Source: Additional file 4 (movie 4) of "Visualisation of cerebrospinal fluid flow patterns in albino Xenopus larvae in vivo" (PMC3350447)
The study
The authors inject polystyrene beads into the brain ventricles of living, anaesthetised albino Xenopus laevis larvae, whose skin and brain are nearly transparent, and follow the beads under a light microscope to learn how cerebrospinal fluid (CSF) moves in the developing brain.

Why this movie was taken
It is part of the region-by-region description of CSF flow in untreated larvae. It shows one stage 48 larva, seen from the dorsal side, in the boundary region between the third ventricle and the cerebral aqueduct (the channel linking the third and fourth ventricles). Beads coated with bovine serum albumin, the standard injection into the fourth ventricle, appear as small dark or bluish dots; they serve as flow tracers. Mainly 3.1 µm white and 5.8 µm blue beads were used; which were used here is not stated. Single bright-field view, no labels. Anterior is probably at the top, but this is not stated for this movie. Frame interval and scale are not given.

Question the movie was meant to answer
Do the beads move in any consistent way in this boundary region and, if so, in which direction and where relative to the walls?

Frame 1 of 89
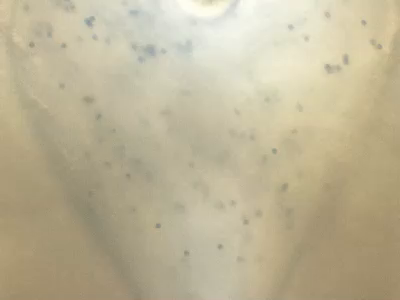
The larva's CSF fills a funnel-shaped cavity here, at the boundary between third ventricle and aqueduct, and the tracer beads are already spread through it. Two oblique, converging walls of neural tissue bound the lumen, which narrows away from a bright rounded midline structure (most likely the tip of the third-ventricle choroid plexus, though the pineal region can't be excluded).

In other Xenopus tadpoles, paralysing cilia abolishes CSF circulation, whereas removing the heart leaves it intact (PMC7731788), so ciliated ependyma is the first candidate motor. Ciliary drive should give steady, directed streams; pulsation should shift many beads back and forth together; diffusion alone would only jitter beads this large. The cilia can't be resolved here, so bead paths must stand in for them.

Beads lie near both walls and across the central lumen, some sharp and others blurred, so they occupy several depths. Some are single; others form clumps, especially toward the wide end, and may be stuck to tissue. If injected into the fourth ventricle as usual, they have passed through the aqueduct, showing the cavities communicate, though injection pressure could have carried them. One frame can't reveal which beads move, or in which direction.

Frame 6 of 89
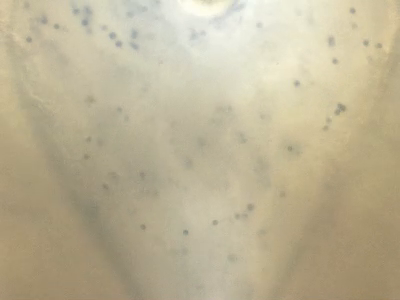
CSF at this boundary is moving in directed, opposing streams. On both sides, beads travel steadily toward the narrow end (presumably the aqueduct), including single beads and clumps near one wall. In the narrowing midline, two sharp beads move the opposite way, back toward the wide end, while on one side of the wide end beads move outward, away from the narrows. Bulk pulsation would push neighbours back and forth together, and diffusion would scatter them, so neither explains these simultaneous opposite paths.

The likeliest driver is ependymal cilia sweeping fluid along the lining, with fluid returning centrally because the passage cannot accept it all. This is inferred: no cilia are resolved, and the streams could lie at different depths.

The clumps near one wall shift and turn, so they are suspended, contrary to my earlier suggestion that clumps may be stuck. A few beads barely move and may be adherent or in slow fluid.

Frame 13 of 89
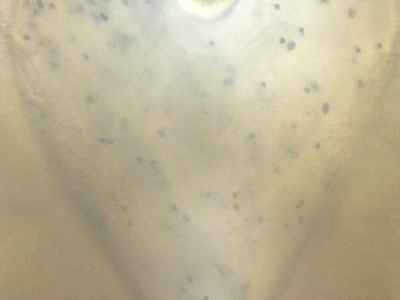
CSF is sustaining two-way circulation here: on both sides it runs steadily toward the narrow end, and along the midline it returns. No bead stream reverses together over the interval, which further weakens pulsation as the main driver. On the fuller side (the one carrying more beads toward the narrows), beads nearer the wall advance somewhat faster than those closer to the midline, fitting drive from cilia on the lining. New beads arriving from the wide end show that this stream is being replenished.

The midline return starts slowly: near the narrows, beads creep toward the wide end. Farther along, beads in the central lumen travel about three times as fast and veer obliquely toward the opposite, sparser side, so the return is gathering into one side of the cavity. More beads emerge at the narrow end and head up the midline, so counterflow probably extends into the passage; my idea of fluid simply turned back at its mouth now looks incomplete.

The clump near one wall strings out and separates, so its beads were only loosely associated, or overlapped at different depths. A few beads beside the walls stay fixed, probably adherent. On that sparser side's wide end, beads still drift outward.

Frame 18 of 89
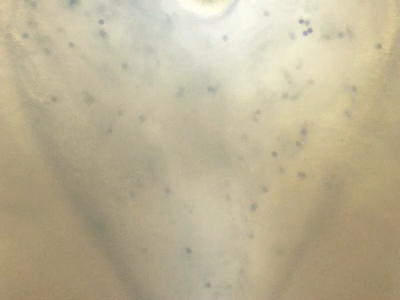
CSF is behaving less like two parallel streams and more like a recirculating cell. On the fuller side, lateral beads keep streaming toward the narrow end, and more arrive behind them from the wide end. The doublet nearest the wall covers the most ground, the pair next to it slightly less, and a bead closer to the midline hardly advances, drifting only slightly inward. This shear fits propulsion at the ciliated lining, though no cilia are visible.

Beads emerging from the narrow end still climb the midline at unequal speeds. Farther along, several veer obliquely toward the sparser side. Near that side's wall, one bead slows little by little in its outward drift, then turns and accelerates toward the narrows. Together these paths suggest that return flow is partly fed back into the wall stream, which would mix CSF locally; no single bead has completed the loop. The outward drift noted earlier at the wide end is probably part of this turn. Beads still fixed at both walls are likely adherent.

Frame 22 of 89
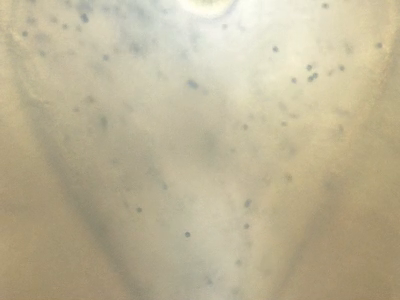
CSF is keeping the same recirculating cell running, and its inner boundary is now clearer. On the fuller side, a trio of beads and a neighbour travel far toward the narrow end almost in formation. Beads nearer the midline cover progressively less ground, and a doublet at the stream's inner edge nearly stalls, drifting inward. Just beyond it, beads creep back toward the wide end, so direction reverses across a narrow shear zone.

One bead lateral to the trio lags behind it, so my "faster nearer the wall" needs softening: the peak may lie slightly inside the lining, or that bead may be at another depth. Cilia remain the probable driver.

A fast bead approaching the narrows blurs, suggesting that it is changing depth, so the circulation may be three-dimensional. Midline beads still veer toward the sparser side, where another bead moves outward, then bends toward the narrows. This repeats the earlier turn and strengthens the case for return flow feeding that wall stream.

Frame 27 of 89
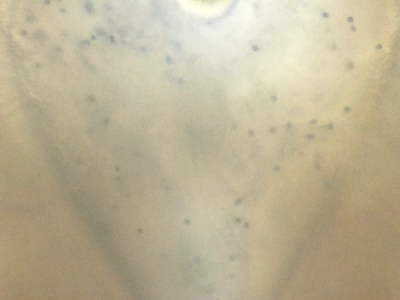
CSF keeps circulating in the same pattern, and shear in the fuller wall stream now pulls its bead group apart. The compact trio and its neighbours have spread into a loose row across the stream: the most lateral bead, the earlier laggard, speeds up and edges past the rear of the trio, while the two medial ones slow and fall behind. A bead at the inner edge barely advances and drifts toward the midline. Back in the wide part, however, beads close to the wall move only about half as fast as this group, so the fastest lane may lie inside the lining there and move toward it as the lumen tapers. Ciliary drive remains possible, as do depth differences.

On the sparser side, several beads run toward the narrows, one accelerating as the lumen tapers. Between the wall streams, one bead climbs slowly and evenly from the narrow end, while a pair farther up veers obliquely toward the sparser side. This continuous return, without collective reversals, again argues against pulsation as the main driver. New beads entering at the wide end replenish the fuller stream.

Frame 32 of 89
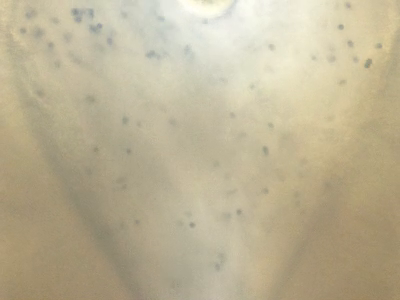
CSF keeps the same recirculating flow running, with the shear on the fuller side now clearest. The bead nearest the wall there, at first behind the row, sweeps toward the narrow end and catches its lateral members before they fade, probably as they change depth. Beads farther in advance much less, and the innermost hardly moves except to drift toward the midline. In this tapering part the fastest motion is closest to the lining, which fits ciliary drive, though no cilia are resolved.

On the sparser side, one bead speeds up steadily as the lumen tapers. Between the wall streams, a bead climbs evenly from the narrow end, and others farther up veer obliquely outward. A group at that side's wide end keeps moving outward and away from the narrows, so part of the return probably continues into the third ventricle.

At the fuller side's wide end, a blurred near-wall bead creeps toward the wall and sharpens into a doublet, far slower than the stream medial to it. This suggests a slow near-wall layer where fluid moves outward and changes depth.

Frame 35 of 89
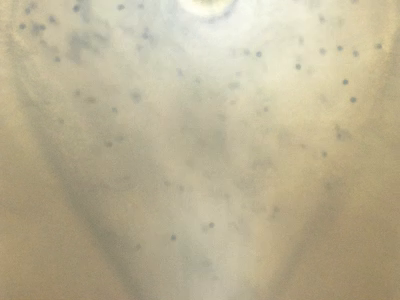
CSF keeps the same recirculating cell running at first, but its later motion can't be traced, because nearly every suspended bead is replaced in one step. Adherent beads at both walls and the walls themselves hold their places, so this is probably a break in the recording rather than a surge of flow.

Before the break, the near-wall doublet on the fuller side travels fastest toward the narrows, while beads at that stream's inner edge barely creep in the same direction. On the sparser side, the more lateral of two beads covers about twice the distance of its medial neighbour. Wall-weighted shear on both sides fits ciliary propulsion. Meanwhile beads climb the midline from the narrow end, and farther up several veer toward the sparser wall, feeding the turn described earlier.

After the break, fresh beads still occupy both sides and the midline, so tracer remains in circulation, but a single frame can't show their directions.

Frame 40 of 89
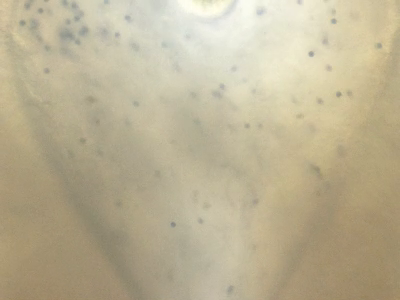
CSF resumes the same two-way circulation after the break, in the same places and directions. That supports a cut in the recording rather than a flow surge, and suggests the pattern is persistent.

On the fuller side, two leading beads accelerate as the lumen tapers, and the rear one closes on the other. Beads at that stream's inner edge slow down, one nearly stopping as it drifts inward. In the row behind the leaders, the most lateral bead covers slightly less ground than its medial neighbours, so in the wider part the fastest lane again lies inside the lining. Depth differences could also explain this, and ciliary drive remains the likely but unseen cause.

On the sparser side, two beads drift outward, then bend toward the narrows, one accelerating markedly, again showing how outward flow joins the wall stream. Midline beads climb from the narrow end at unequal speeds, while others at the sparser side's wide end move outward and away from it. Again, no collective reversal appears.

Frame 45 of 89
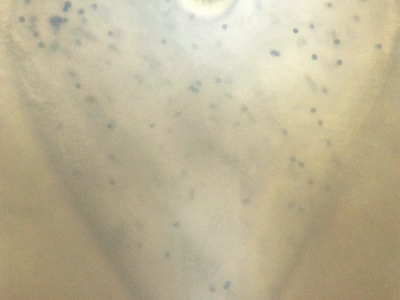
CSF maintains the recirculating cell, and the fuller wall stream now shows a graded speed profile. In a row of four beads there, the second from the wall travels farthest toward the narrows and accelerates. The two more medial beads cover progressively less ground, and the most lateral manages little more than half the leader's distance. This strengthens the view that flow peaks slightly inside the lining. Friction at the wall could create that slower layer even if cilia drive the stream, though depth differences could contribute.

At this stream's inner edge, one bead slows and drifts inward, while another stops advancing and begins edging back toward the wide end. That suggests fluid passes from the wall stream into the return before reaching the narrows. On the sparser side, a sharp bead almost stalls as a neighbour nearer the midline climbs, marking a similar reversal zone. Farther up, a doublet veers toward the sparser side, where the wide-end clump still moves outward and away. Neighbours never reverse collectively.

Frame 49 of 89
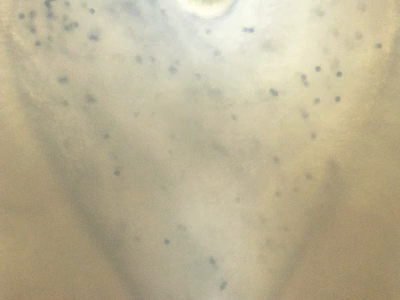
CSF keeps the recirculating cell turning, and the fuller wall stream again carries its tracers fastest slightly inside the lining. In a group crossing the wide part together, the two lateral beads cover roughly three-quarters of the distance of those just medial to them. A doublet farther in covers an intermediate distance, and the next bead toward the midline still less. A bead beyond that mostly drifts inward, crossing toward the return. Ciliary drive slowed by wall drag would explain this, though depth differences remain possible.

At the narrow end, one midline bead climbs steadily while its close neighbour barely moves, so the edge of the return is sharp or these beads lie at different depths. Nearer the sparser wall, one bead accelerates into the narrows. Farther up, a midline doublet veers toward that side, where other beads drift outward and bend toward the narrows.

The wide-end clump strings out while moving away, suggesting that this outflow, too, is sheared. Unequal, opposing paths persist without collective reversal.

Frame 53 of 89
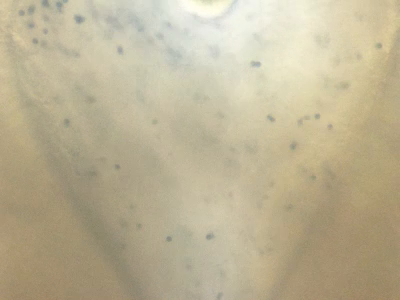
CSF keeps the recirculating cell running, but the fuller wall stream now carries its most lateral tracers fastest. In one group there, the outermost bead starts no faster than its medial neighbour, then accelerates and passes it as the lumen tapers. Ahead, another lateral bead travels farthest of all. Distances shrink toward the midline, where a doublet progressively slows and the next bead drifts inward and slightly back. My peak "inside the lining" therefore isn't fixed: it shifts wallward as the wall converges, or beads simply sample different depths. Unseen ciliary drive fits either.

On the sparser side, one bead starts slowly, then sharpens and accelerates toward the narrows, so it is probably entering faster flow at another depth. At that side's wide end, a doublet and single bead still move obliquely outward and away.

At the narrow end, one midline bead climbs while another nearby slips deeper into the narrows and a third barely moves, so opposing streams adjoin or overlap there.

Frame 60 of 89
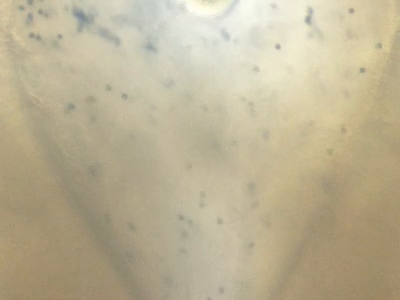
CSF keeps the recirculating flow turning, and the reversal at the fuller stream's inner edge is now easier to follow. Two doublets there advance ever more slowly, drifting toward the midline and blurring; the innermost nearly stops. They are probably leaving the wall stream and changing depth. Among three neighbours farther out, the most lateral covers nearly twice the distance of the most medial before they fade, again consistent with ciliary drive at the lining, though no cilia are resolved.

Close to that wall, one bead sharpens while moving outward and away from the narrows, then bends back and runs toward them several times faster; a second bead then repeats the outward, sharpening part of this path as others pass the opposite way. Fluid beside the fuller wall thus seems to roll over, changing depth before it is swept along the lining.

In the midline, a doublet climbs steadily and its beads separate, while others follow from the narrow end. Farther up, a pair drifts toward the sparser wall, where another bead hesitates and then accelerates toward the narrows. The large wide-end clump, now more sharply focused, still moves outward, and fresh beads enter the fuller side.

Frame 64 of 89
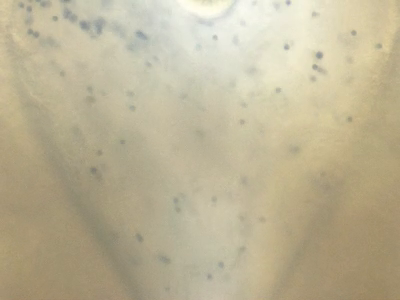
CSF keeps the recirculating cell turning, and the fuller wall stream shows both speed profiles at once. In its wide part, a bead nearest the wall covers about half the distance of the cluster just medial to it, whereas farther along another lateral bead speeds up as the wall converges and slightly outpaces its medial neighbours. The fastest layer thus probably shifts wallward with the taper, as suggested earlier, though depth differences remain possible. At the inner edge, one bead slows almost to a stop and drifts inward, while its neighbour makes no headway.

On the sparser side, one bead accelerates steadily towards the narrows, covering about twice its medial neighbour's distance, while others nearer the midline drift outward to feed that stream. Close to the narrows, a bead climbs out as another descends just lateral to it, so return flow reaches well toward this wall, perhaps at another depth. Midline beads climb more slowly, and the wide-end clump continues outward. Unseen ciliary drive still fits best.

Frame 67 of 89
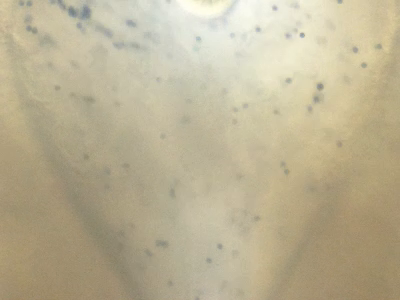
CSF keeps the recirculating pattern turning, and a turn now shows at the wide end of the fuller side. One bead travels outward from just behind the rounded midline structure, then bends toward the narrows and joins the inner part of the fuller stream, while a neighbour drifts outward behind it. Beads climbing from the narrows veer the other way, toward the sparser side, so this turn is probably a small eddy behind the structure rather than aqueduct return feeding both walls. On the sparser side, a bead turns from outward flow and accelerates as it bends toward the narrows.

In the fuller stream, the bead nearest the wall covers about half the distance of the group medial to it, again placing fastest flow inside the lining. Farther along, a blurred bead resolves into a doublet whose lateral member swings ahead, as shear would turn it. Inner-edge beads stall while drifting inward.

Near the narrows, a bead descends beside the sparser wall as an adjacent doublet climbs past it, so opposing streams lie very close or overlap in depth. Ciliary drive remains inferred.

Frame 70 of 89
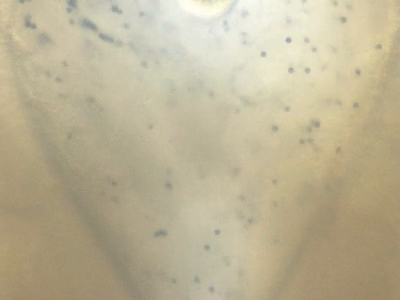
CSF keeps the same circulation going, and on the fuller side the turn behind the midline structure can now be read in stages. One bead moves outward and away from the narrows, a neighbour drifts straight outward before starting to bend, and a third is already turning toward the narrows. Lateral to them, a side-by-side pair streams that way at equal speed, among beads that entered from the wide end. The turn therefore supplies only the inner part of this stream; at the stream's inner edge, other beads bend toward the midline and start across it toward the sparser side, so a small eddy is closing behind the structure.

Farther along, the stream stays sheared: a lone bead just medial to the leading trio covers about three-quarters of its distance, and the next bead inward less than half, both slowing. Toward the narrows, a pair separates as its lateral member goes nearly twice as far. Yet one faint bead near the wall almost stalls, perhaps from drag, adhesion or a different depth.

Midline beads still climb and veer toward the sparser side, whose wide-end clump continues outward. Ciliary drive remains inferred.

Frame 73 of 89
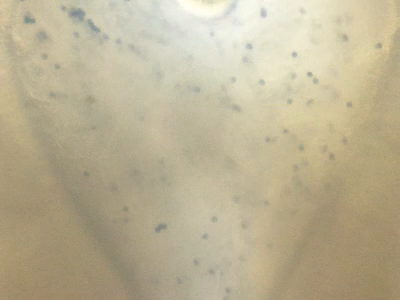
CSF keeps the same circulation turning, and the midline return slows just beyond the narrows: two beads near the narrow end climb clearly farther than two higher up, and a doublet beside them barely advances. Farther into the wide part, beads veering toward the sparser side run at least as fast as those leaving the narrows, so widening alone can't explain the slow stretch; joining the outflow on that side or a change of depth probably contributes.

The faint near-wall bead on the fuller side that had almost stalled now creeps and then accelerates toward the narrows, so it wasn't firmly adherent and was probably in a slow layer. Medial to it, the lateral member of a pair swings ahead, turned by shear, while an inner-edge bead drifts toward the midline. At this side's wide end, one bead moves outward as another pair is already speeding toward the narrows, repeating the turn.

Near the sparser wall, one bead turns and accelerates toward the narrows as a close neighbour passes outward and away, suggesting stacked flows there too. Farther along, another bead loses speed, so acceleration with the taper isn't universal. Ciliary drive remains inferred.

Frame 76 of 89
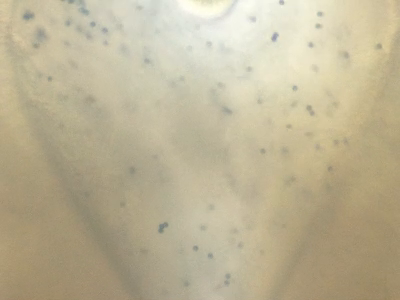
CSF keeps the same circulation going, and a clump at the inner edge of the sparser wall stream now acts as a small shear gauge. It barely travels but rotates, revealing at least three beads (I called it a doublet last time). Its wallward side swings toward the narrows and its midline side away, as expected between opposing streams.

On the fuller side, a single bead and a pair advance equally, a bead nearer the wall slightly farther, and beads toward the midline progressively less; the innermost mainly drift inward. Near the narrows, beads on both flanks drift toward the climbing midline beads, so wall streams probably lose fluid to the return there too.

Beside the fuller wall, one bead passes a fixed, probably adherent bead, while another advances and then almost stops, perhaps in a slow layer or briefly caught. Its neighbours keep moving, so this isn't a pulse. The sparser side's wide-end clump has largely left the view. Ciliary drive remains inferred.

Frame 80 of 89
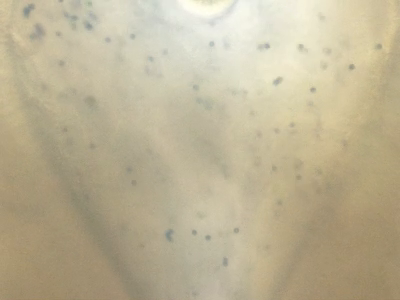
CSF keeps the same circulation turning, and the fuller side's wide-end turn is now traced by two beads. The more lateral bead moves outward and toward the narrows, then straightens into the wall stream; the other follows more slowly, but accelerates. A bead behind the midline structure barely moves, as expected in the slow fluid of a small eddy there, though it might be adherent.

In the fuller stream, a doublet turns with its lateral member swinging ahead. Distances shrink toward the midline, where one bead slows almost to a stop. But a blurred bead nearest the wall covers only about a quarter of the doublet's distance, so the slow near-wall layer persists.

On the sparser side, two beads run fast toward the narrows, one accelerating; another resolves into two beads, one left almost still as its partner advances. The inner-edge clump keeps rotating and drifts toward the midline. Several beads climb from the narrows while one beside them descends, without collective reversal. Ciliary drive remains inferred.

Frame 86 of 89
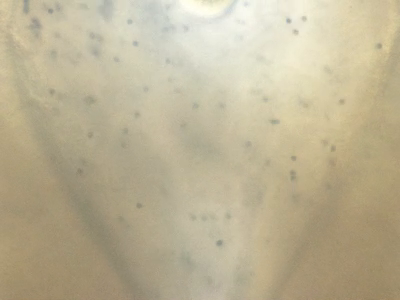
CSF keeps the same circulation turning, and each wall now shows a turn completed by a single bead. On both sides, a near-wall bead drifts outward, bends toward the narrows and then accelerates several-fold, as if entering faster fluid. At the wide midline, the bead that had barely moved now drifts toward the fuller side and away from the narrows, so adherence looks unlikely; it follows the small eddy behind the midline structure. Others there veer toward the sparser side, as do the beads climbing from the narrows. The return therefore turns to one side rather than dividing.

In the fuller stream, a bead overtakes its medial neighbour, while an inner-edge doublet slows steadily and keeps turning with its lateral member ahead. On the sparser side, a nearly stationary bead also accelerates toward the narrows. The inner-edge clump there slips inward and toward the narrows, blurring, as midline beads beside it climb; it is probably sinking or rising into an opposing layer. Fresh beads enter the fuller side. Ciliary drive remains inferred.

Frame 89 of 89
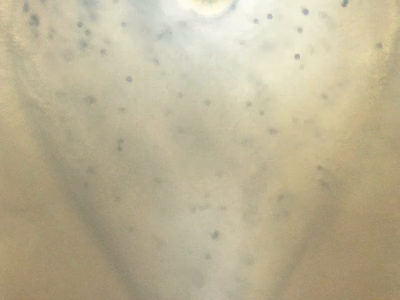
CSF ends the movie still turning in the same pattern, with neither side pausing. On the fuller side, several beads show the wide-end turn at different stages: one drifts straight outward, two more curve toward the narrows, and a pair already in the stream advances together. Farther along, a bead nearer the wall accelerates and covers well over half again the distance of its medial neighbours, while the inner-edge doublet barely creeps. On the sparser side, by contrast, a near-wall bead moves slowly as a more medial one speeds past it, so the fastest layer doesn't always hug the lining, unless these beads lie at different depths.

Midline beads climb from the narrows, the deepest one fastest, and those farther up veer toward the sparser side and away.

Overall, tracers run toward the narrow end along both walls and return centrally, but the two sides are unequal: the fuller side carries the stronger stream inward, and the sparser side carries most of the return out into the wide cavity. This persistent, non-reversing pattern fits ciliary drive, but without visible cilia or a test that stops them, the cause remains inferred.

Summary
CSF at this boundary keeps a steady, left-right asymmetric circulation. By frame 6, beads ran toward the narrow end (presumably the aqueduct) along both tapering walls, while midline beads returned toward the third ventricle. The fuller side carried the stronger stream, entering from the wide end. The return did not divide: of 52 bead tracks followed in it, 41 veered toward the opposite, sparser side, 10 went nearly straight and 1 veered the other way. Most of that side's wide-end fluid, densely beaded, flowed outward and away; only its wall-side part turned back toward the narrows. Inner-edge beads of the fuller stream also bent toward the midline. Clearest from frame 64, a small eddy turned behind the rounded midline structure (probably the choroid plexus tip). Between frames 34 and 35 almost all suspended beads were replaced while walls and fixed beads stayed put, probably a recording break; the pattern then continued. No collective reversal was seen, so pulsation is unlikely to dominate. In other Xenopus tadpoles, paralysing cilia stops CSF circulation and removing the heart does not (PMC7731788), so ependymal cilia are the probable motor, but none were resolved. Such circulation would mix CSF locally while exchanging it between cavities.

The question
Yes: beads move consistently, in directions set by position. Along both walls of the taper they travel toward the narrow end; centrally they return toward the wide end, then veer to one side and mostly leave there, with some rejoining that side's wall stream. If anterior is at the wide end, wall flow is posterior and central flow anterior. Frames 6–13 show the opposing streams, 18–32 and 40–53 the shear and sparser-side turn, 54–60 and 80–89 near-wall turns on the fuller side, and 64–89 the eddy. The movie answers direction and lateral position clearly, but anatomical orientation, depth, absolute speed and driving force remain unresolved, and it shows one larva.

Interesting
1. In the wide part of the fuller stream, flow is fastest about halfway between midline and wall and roughly twice as fast as beside the wall; in the taper the fastest beads run close to the wall, up to about twice as fast again. The lining of the taper may therefore be the stronger motor. In Xenopus, the aqueduct entrance also has long cilia on the subcommissural organ in its roof (PMC3848805). Confidence in the shift is good; in its cause, low. Test: depth-resolved tracking with high-speed imaging and local inhibition of cilia.

2. The return turns to one side, and the two sides carry unequal flow. The paper's wider third-ventricle movie, also at stage 48, shows the same handed pattern, so it may be a regular feature. It could deliver signals from the aqueduct preferentially to one wall. I am confident of the asymmetry here, but not of its function. Test: compare many larvae, including ones with reversed left-right axes, and follow dye released at the midline.

3. Neighbouring beads pass in opposite directions, a clump rotates between streams (frame 76), and near-wall beads sharpen as they turn (frames 54–60). Flow is probably stacked in depth as well as side by side: elsewhere in Xenopus, dorsal aqueduct flow runs rostrally and ventral flow caudally (PMC7731788). The shear is convincing; the layering is less certain. Test: light-sheet imaging of fluorescent beads, tracked in three dimensions.

